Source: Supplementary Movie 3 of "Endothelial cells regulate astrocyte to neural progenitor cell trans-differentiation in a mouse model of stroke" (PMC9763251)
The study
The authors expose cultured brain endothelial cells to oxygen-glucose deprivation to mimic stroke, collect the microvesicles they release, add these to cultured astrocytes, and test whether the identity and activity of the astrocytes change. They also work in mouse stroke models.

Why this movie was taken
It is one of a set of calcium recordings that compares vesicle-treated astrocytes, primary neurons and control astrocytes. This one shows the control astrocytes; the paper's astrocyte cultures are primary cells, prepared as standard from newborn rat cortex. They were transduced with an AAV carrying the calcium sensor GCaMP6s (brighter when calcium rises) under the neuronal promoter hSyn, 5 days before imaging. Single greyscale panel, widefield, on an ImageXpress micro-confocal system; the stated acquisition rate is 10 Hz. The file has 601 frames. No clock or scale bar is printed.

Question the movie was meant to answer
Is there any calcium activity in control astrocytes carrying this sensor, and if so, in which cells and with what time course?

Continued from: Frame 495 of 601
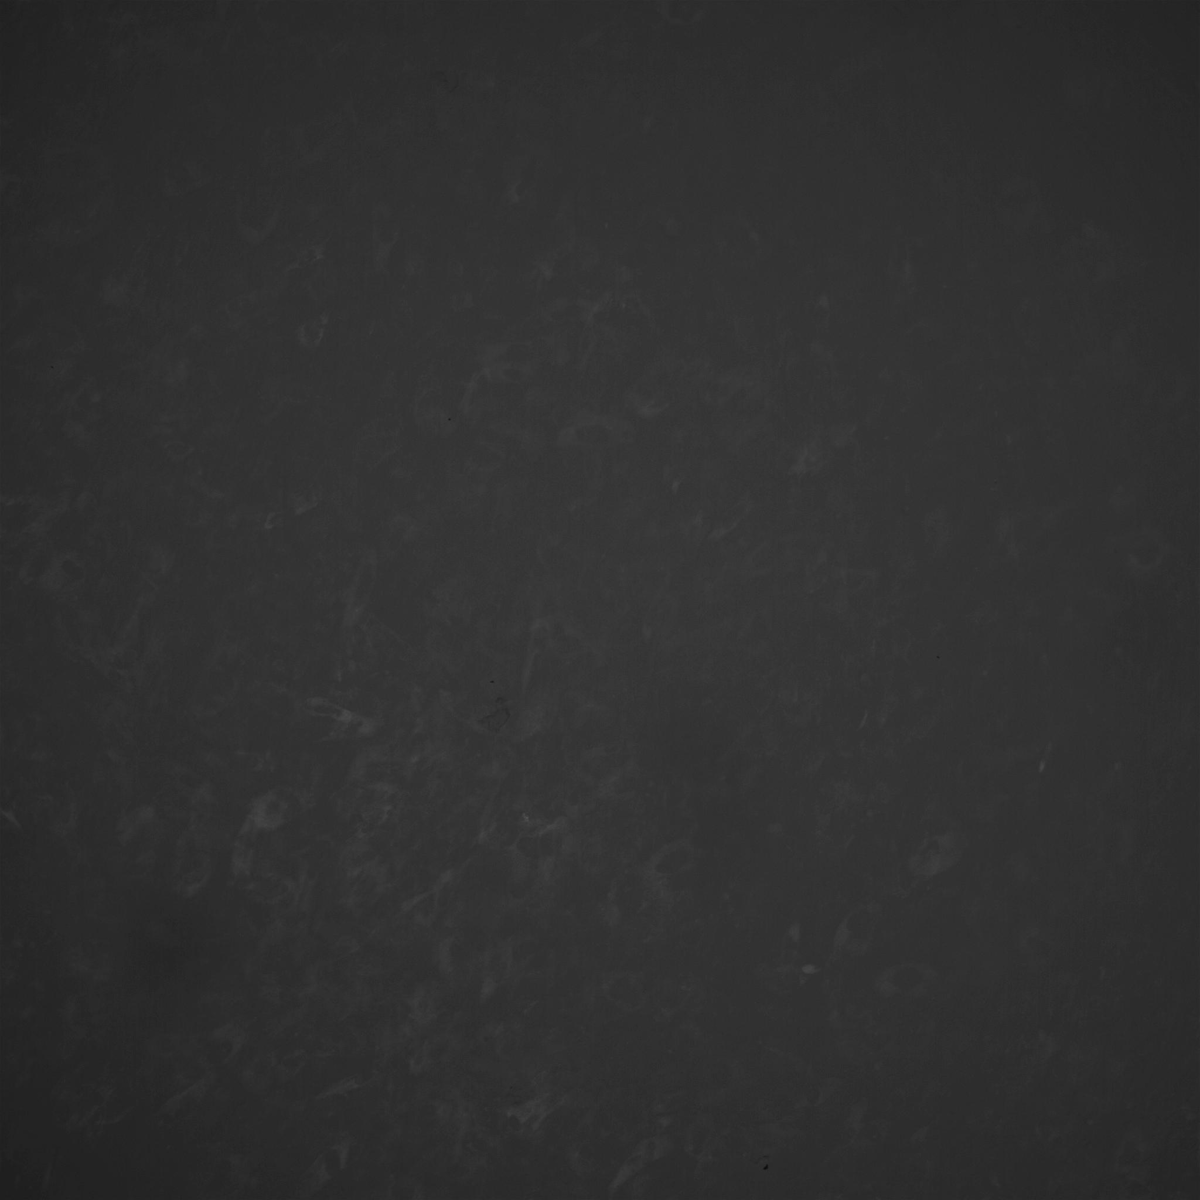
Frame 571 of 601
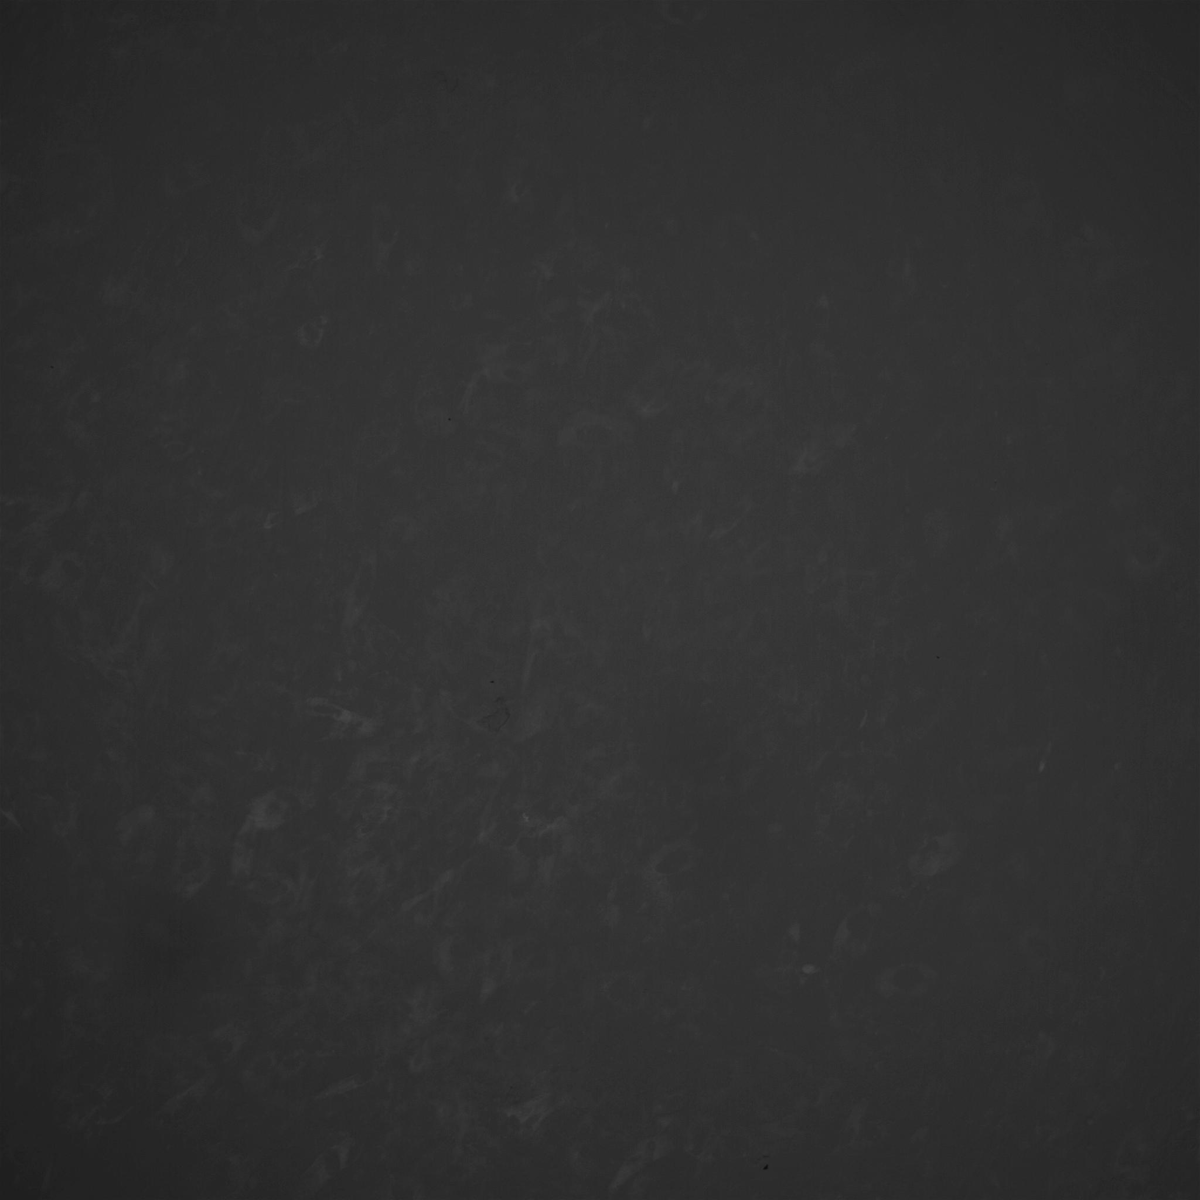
The astrocytes still show no calcium rise as the recording nears its end. The ring-shaped and spindle-shaped cells of the crowded region stay in place and fade slightly, with no rise that builds and decays and no spread to neighbours. The small intense body also weakens without flashing, as continued bleaching would predict. The lone speck still glides at much the same pace through the gap between cells, growing dimmer as it goes.

About 28 to 57 seconds have probably passed since the start. Over that time, nothing resembles the repeated, synchronous calcium entry of a firing neuronal network. Without a stimulus, receptors for ATP or glutamate may have had too little agonist to trigger release from the stores, but the movie cannot test that.

The quiet describes only cells that carry the sensor, and the movie does not show which do. Because hSyn is usually weak in astrocytes, poorly loaded cells could signal unseen, and a single field cannot show how typical this is of control cultures.

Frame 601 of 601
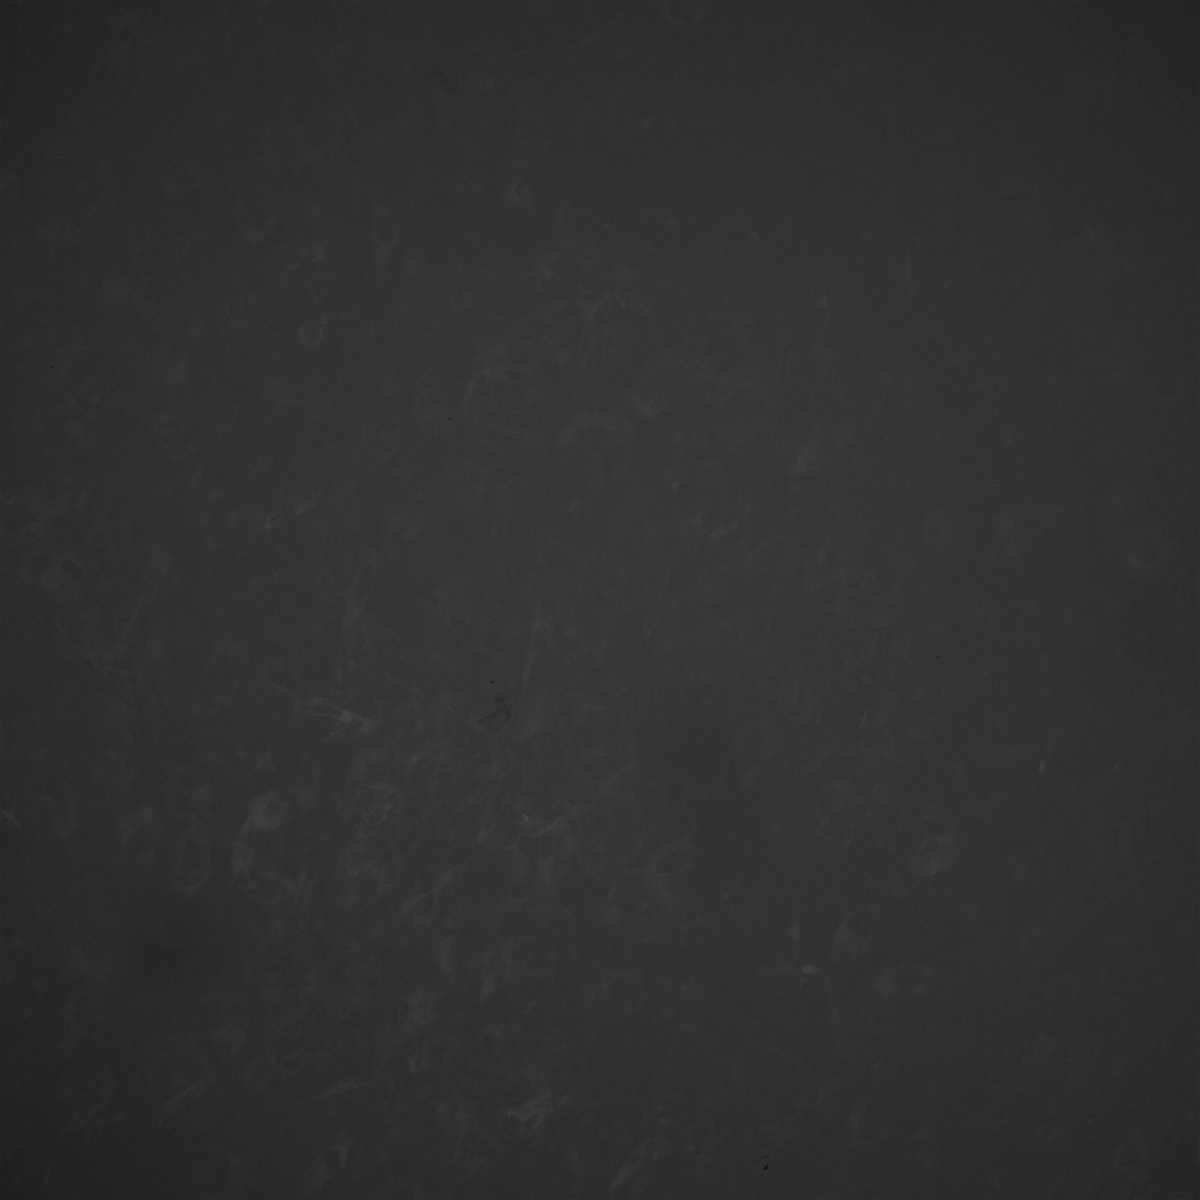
The astrocytes end the recording as they began it, without a calcium rise in any soma, process or group of neighbours, and the ring-shaped and spindle-shaped cells change hardly at all in this last stretch. GCaMP6s reads one intensity with no calibration, so the movie shows only that no rise appears; a low calcium level is inferred.

Over the roughly 30 to 60 seconds recorded, I therefore find no calcium activity in any visible cell, only a shared loss of about three-quarters of the cells' contrast, probably bleaching. This does not show that the astrocytes were silent. In the companion recording, control astrocytes given GCaMP6s under a ubiquitous promoter show spontaneous rises in about twenty places, many rising and falling over roughly a tenth to a third of a file of the same frame count. Too little sensor from hSyn is thus a better explanation here than cells without calcium signals, although a difference between cultures is possible.

As a baseline for vesicle-treated cells, this quiet needs care. If treatment made astrocytes more neuron-like, hSyn might drive more sensor, so activity could become easier to see as well as more frequent. Separating these would need matched sensor levels and a stimulus such as ATP.

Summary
In other work, astrocytes raise calcium mainly when ATP or glutamate receptors drive IP3 production and release from the endoplasmic reticulum. Neurons admit calcium through voltage-gated channels and often fire together. GCaMP6s should brighten in either case, if the cell makes it.

These control astrocytes did neither visibly. Over roughly 30 to 60 seconds, no cell rose and recovered, and no signal passed between neighbours. Pumps and leak may have been in balance, but the sensor is uncalibrated and may be scarce, so low calcium is inferred.

The main change was a smooth fade. Cell contrast fell by about a tenth by frame 11, to less than half by frame 191 (about 10 to 19 seconds) and to about a quarter by frame 601. Seventy-three well-defined cells all kept 19 to 27% of their starting contrast, and fine granules faded as much as whole cells. This fits bleaching and argues against focus drift or calcium clearance, which should differ between cells. The file holds its average brightness constant, so the dark margin's brightening is not calcium and the true loss is probably larger. Cells kept their positions and outlines.

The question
I saw no calcium activity in any visible control astrocyte, so there is no active cell or time course to describe. A rise of about a tenth of a cell's own glow lasting a few seconds should have been detectable in the well-defined cells.

The movie answers the question only for this promoter. In the companion recording of control astrocytes, with GCaMP6s under a ubiquitous promoter, about twenty places rise in a file of the same frame count, many for roughly a tenth to a third of it. Control astrocytes can therefore signal spontaneously. The silence here is best read as hSyn giving too little sensor to show it, although different cultures could also differ in activity. It excludes repeated neuron-like bursting only in cells that carry the sensor. Weak or local events could be missed, the movie shows one field, and no known stimulus proves that the sensor responds.

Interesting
The resting glow may be largely autofluorescence. It is granular and spares the nucleus, and similar ring-shaped glow fades similarly in the ubiquitous-promoter recording, where calcium rises instead light up whole flat cell bodies that had been faint. In one mixed culture, a lentiviral synapsin promoter gave no detectable reporter in GFAP-positive glia (PMC6181963). I am moderately confident. An untransduced culture imaged the same way and GFP staining with GFAP and neuronal markers would settle it.

One small speck, about a third of a nucleus wide, rests until about frame 61 and then travels nearly straight for about three nuclear lengths, past a crescent-shaped cell and into the gap beyond. It fades like its surroundings, so it is movement without a calcium rise. I am confident of the motion and unsure of its nature: a surface particle, a cell fragment or a vesicle in an unseen process. A membrane or lysosome dye and simultaneous phase contrast would help.

The poorly labelled margin of the field keeps more of its faint contrast, over half, and is darker at the start. Weaker light there would explain both its dimness and slower bleaching, so the difference from the crowded region need not reflect cell density or viral uptake. My confidence is moderate. Flat-field correction and nuclear counts would test it.

